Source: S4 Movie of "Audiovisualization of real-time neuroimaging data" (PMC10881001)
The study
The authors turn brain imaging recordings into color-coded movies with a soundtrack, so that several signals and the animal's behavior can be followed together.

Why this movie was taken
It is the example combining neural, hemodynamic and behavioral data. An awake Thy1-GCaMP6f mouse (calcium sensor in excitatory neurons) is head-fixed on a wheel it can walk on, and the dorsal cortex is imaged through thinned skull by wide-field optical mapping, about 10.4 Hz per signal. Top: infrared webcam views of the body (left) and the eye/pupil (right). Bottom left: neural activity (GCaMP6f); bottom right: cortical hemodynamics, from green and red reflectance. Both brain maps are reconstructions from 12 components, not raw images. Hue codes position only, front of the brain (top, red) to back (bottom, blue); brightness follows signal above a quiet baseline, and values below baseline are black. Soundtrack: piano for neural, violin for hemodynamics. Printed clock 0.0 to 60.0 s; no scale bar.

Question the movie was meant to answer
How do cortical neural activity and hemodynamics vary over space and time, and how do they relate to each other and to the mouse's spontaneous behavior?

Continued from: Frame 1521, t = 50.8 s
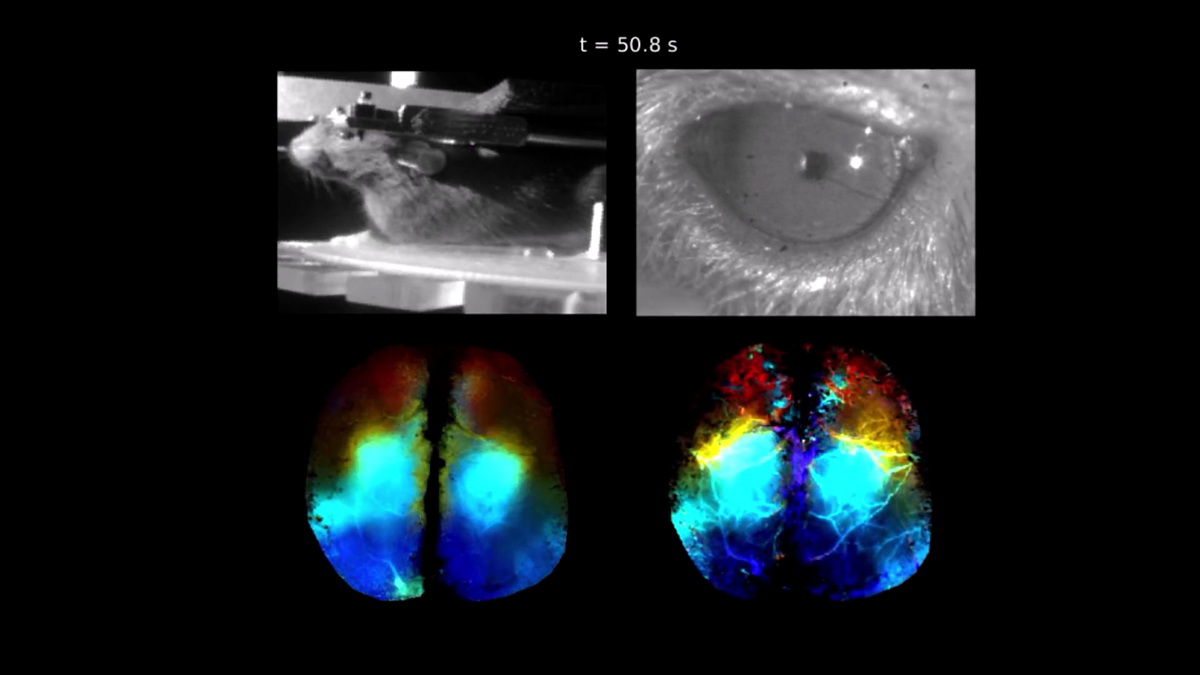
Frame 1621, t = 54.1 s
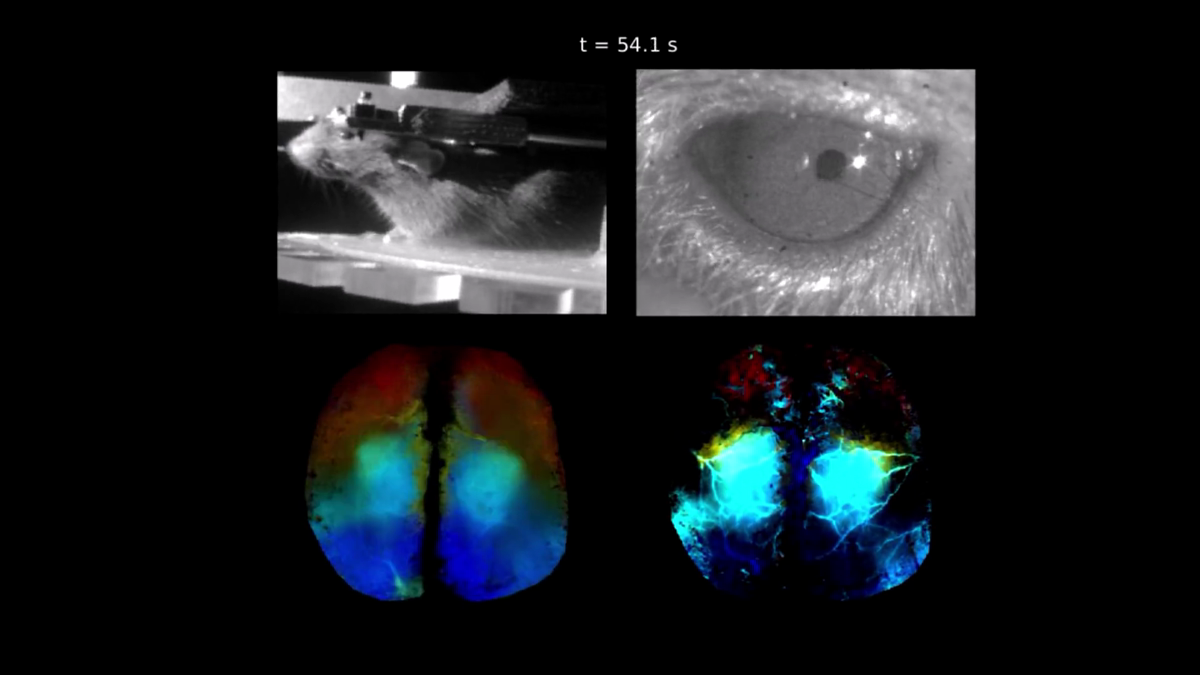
The mouse keeps running until about 52.6 s and then winds down, and its limb and trunk cortex quiets with it while that cortex's vessels stay filled. GCaMP6f there remains intense through 52.4 s, drops within a few tenths of a second as the wheel stops, rebounds by 53.2 s around a single step at 53.4 s, falls again near 53.7 s and is weak but not silent at 54.1 s as the body gathers up. Fading locomotor drive and limb feedback probably explain the falls, and the step may account for the rebound.

Central blood stays high throughout, again suggesting that vessels recover more slowly than neurons. Because it does not visibly rise as calcium drops, hemoglobin absorption is an unlikely main cause, though a saturated display could hide a change. Frontolateral blood fades from about 51 s, and posterior blood becomes weak and intermittent, leaving a focal response over the most active cortex. Frontal calcium strengthens as frontal blood dims, so absorption may contribute there.

The pupil widens from about 51.1 s, peaks near 52.2 s about a quarter larger, and has eased slightly by 54.1 s. Here dilation trails the first steps by more than two seconds, and the faster running after 50 s by about one, so it may follow effort or arousal rather than movement itself.

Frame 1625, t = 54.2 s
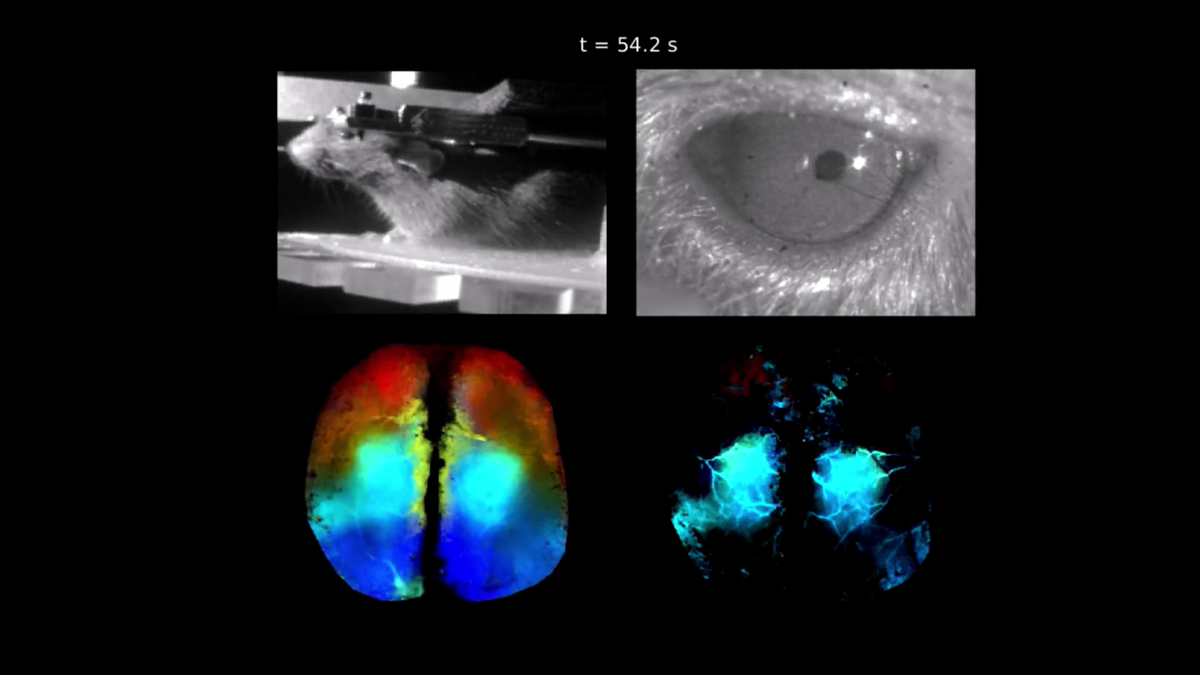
Excitatory neurons re-engage across both hemispheres within about a tenth of a second, so the quieting of limb and trunk cortex at 54.1 s was not a lasting shutdown. GCaMP6f rises most there and along the medial strips, probably medial motor or cingulate cortex, and more modestly in frontal and lateral areas. Trunk, forepaws and wheel hardly move, so no new limb movement explains it; shared motor preparation or arousal-related drive is possible, as in the similar surge at 48.2 s. The pupil stays enlarged but does not visibly widen further, so arousal is maintained rather than newly stepped up.

The hemodynamic signal drops at the same moment: the midline and the band behind the frontal areas go below baseline, and central blood shrinks to a core with its branching vessels. That is too fast for arteriolar constriction answering the earlier calcium fall, so a pressure-driven blood shift or slight brain motion is likelier, and reduced hemoglobin absorption may inflate the calcium rise.

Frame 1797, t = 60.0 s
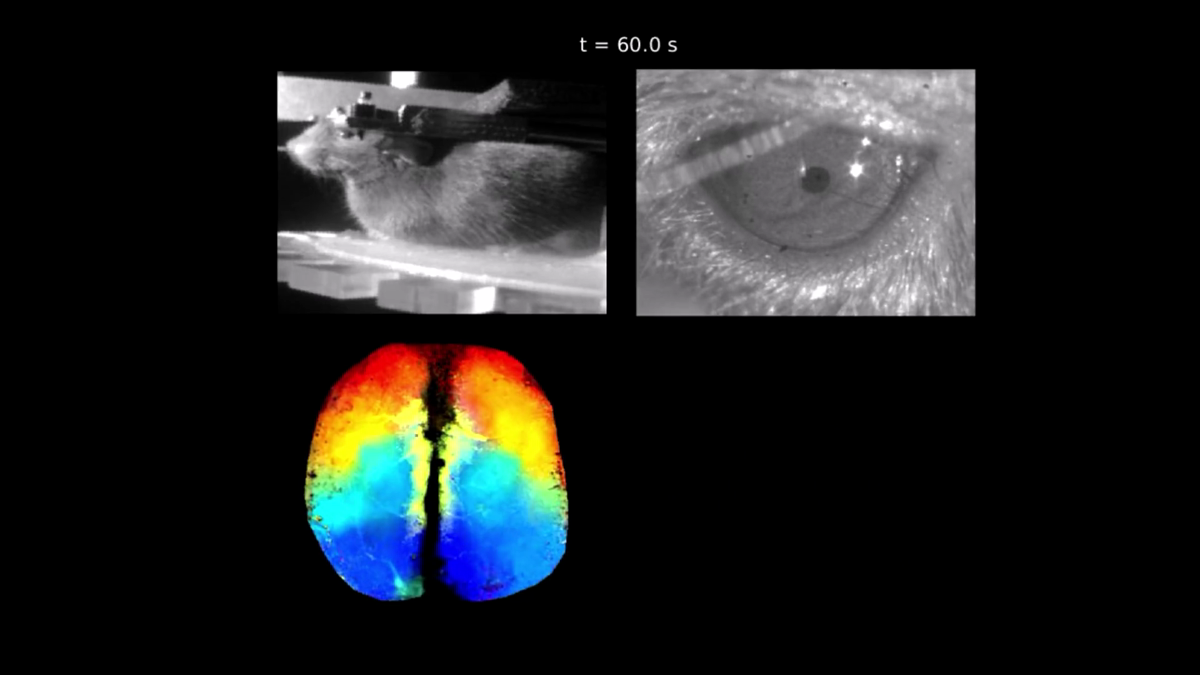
The mouse makes one last whole-body shift, settles, then holds its whiskers across its eye as its excitatory network reignites. The trunk gathers and the wheel turns from 54.4 to 54.9 s, so the 54.2 s surge led this movement by about 0.2 s. Limb and trunk GCaMP6f weakens by 56.1 s, flares again from 56.7 s, and a small wheel shift follows at 57.1 s; it dims by 58.1 s. From 57.4 s a blurred whisker crosses the eye; by 59.0 s both hemispheres surge, mainly in frontolateral motor and somatosensory cortex, and probable whisker cortex intensifies on one side by 60.0 s. Whisker drive and feedback could contribute. The pupil ends slightly smaller, arguing against an arousal surge.

Central blood outlasts the first calcium fall and wanes gradually from about 56 s, fitting delayed coupling, then collapses between 58.1 and 58.8 s despite the flare at 57 s. It is wholly below baseline at 59.0 and 60.0 s, with no delayed filling before the movie ends. Simple coupling cannot explain this; passive blood shifts, motion or recording-edge processing may contribute, and lost hemoglobin absorption may inflate the calcium surge. Coupling here is therefore regional and state-dependent at best.

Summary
In this awake mouse, excitatory neurons, local vessels and spontaneous behavior interact on different timescales. Firing raises GCaMP6f calcium within a fraction of a second, whereas vessel filling is slower and outlasts it. The pupil constricts early, probably a light reflex or falling arousal. While the mouse is still, the cortex fires in brief bilateral pulses (2.0 to 7.3 s). At 10.5 to 10.8 s activity starts in frontolateral, probably motor and face or forelimb, cortex with a facial movement. Whole-body movement then shifts activity to limb and trunk cortex by 11.5 to 12.3 s, and probable grooming returns it frontolaterally (15.3 to 26.3 s). Limb and trunk cortex switches on at 26.5 s, 0.4 s before the next bout, and weakens after 29.8 s as the wheel slows, while central vessels remain filled. Activity spreads across both hemispheres just before and during a run (36.2 to 38.0 s), during a pause with probable whisking (41.8 to 43.2 s), around movement (48.2 to 49.9 s), and with whisker movement at 59.0 to 60.0 s, when the hemodynamic signal is entirely below baseline.

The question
The movie answers this partly. It shows clearly that cortical activity is bilateral, changes region within a second and often matches behavior: frontolateral with facial movement and grooming, limb and trunk with whole-body movement. It often leads the movement by 0.2 to 0.4 s (26.5, 36.2, 48.2, 54.2 s). The link is not exclusive, since limb and trunk cortex is also active without walking (41.8 to 43.2 s). Blood sometimes follows locally after about 0.7 to 1.5 s and persists longer (11.3 to 12.3 s, 27.5 to 31.5 s, 37.1 to 38.4 s, 49.8 to 54.1 s). On a faster scale the two signals oppose each other: their moment-to-moment changes are negatively related (correlation about -0.4) within 0.1 s, most obviously at 36.2, 48.2 and 54.2 s, so no single lag fits. Hemoglobin absorption, motion, reconstruction and thresholding prevent a firm measure of coupling or causation.

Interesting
1. Blood collapses as calcium surges, and at 36.1, 48.1 and 54.2 s it does so before the body moves; near 59 s it vanishes without a run. Intracranial pressure rises before locomotion in other head-fixed mice [PMC8802326] and could displace blood, but brain motion or residual hemoglobin crosstalk could also cause it. I am confident of the pattern but not the cause. Imaging vessel diameter with two-photon microscopy, recording intracranial pressure, and imaging GFP control mice would separate these.

2. Limb and trunk cortex activates 0.2 to 0.4 s before trunk and wheel move (26.5, 36.2, 48.2, 54.2 s), with an eye turn at or just before the surge in three of these (26.5, 36.1, 54.0 s). This suggests preparation; related work also notes preparatory activity before locomotion [PMC10592480]. Confidence is moderate: muscle tensing would be invisible here, and camera synchrony matters. Limb muscle recordings with synchronized cameras would test it.

3. The pupil starts widening within a few tenths of a second of movement in three bouts (11.5, 27.0, 36.4 s) and peaks two to three seconds after it; in the fourth it waits until about 51 s, over two seconds after the first steps. Arousal may rise with movement and the iris respond slowly: stimulating the locus coeruleus widens the pupil after about 1.1 s [PMC5105162]. Confidence is moderate, with few bouts and light also setting pupil size. Noradrenergic and cholinergic axon imaging under constant light, aligned to wheel speed, would test this.

4. Posterior cortex has strong calcium but a weaker, later blood rise than limb and trunk cortex (12.3, 27.5 to 28.7 s). Coupling strength may differ by region, but vessel density or the reconstruction could mimic this. Confidence is low to moderate. Raw maps, with visual and limb stimuli matched for spiking, would test it.

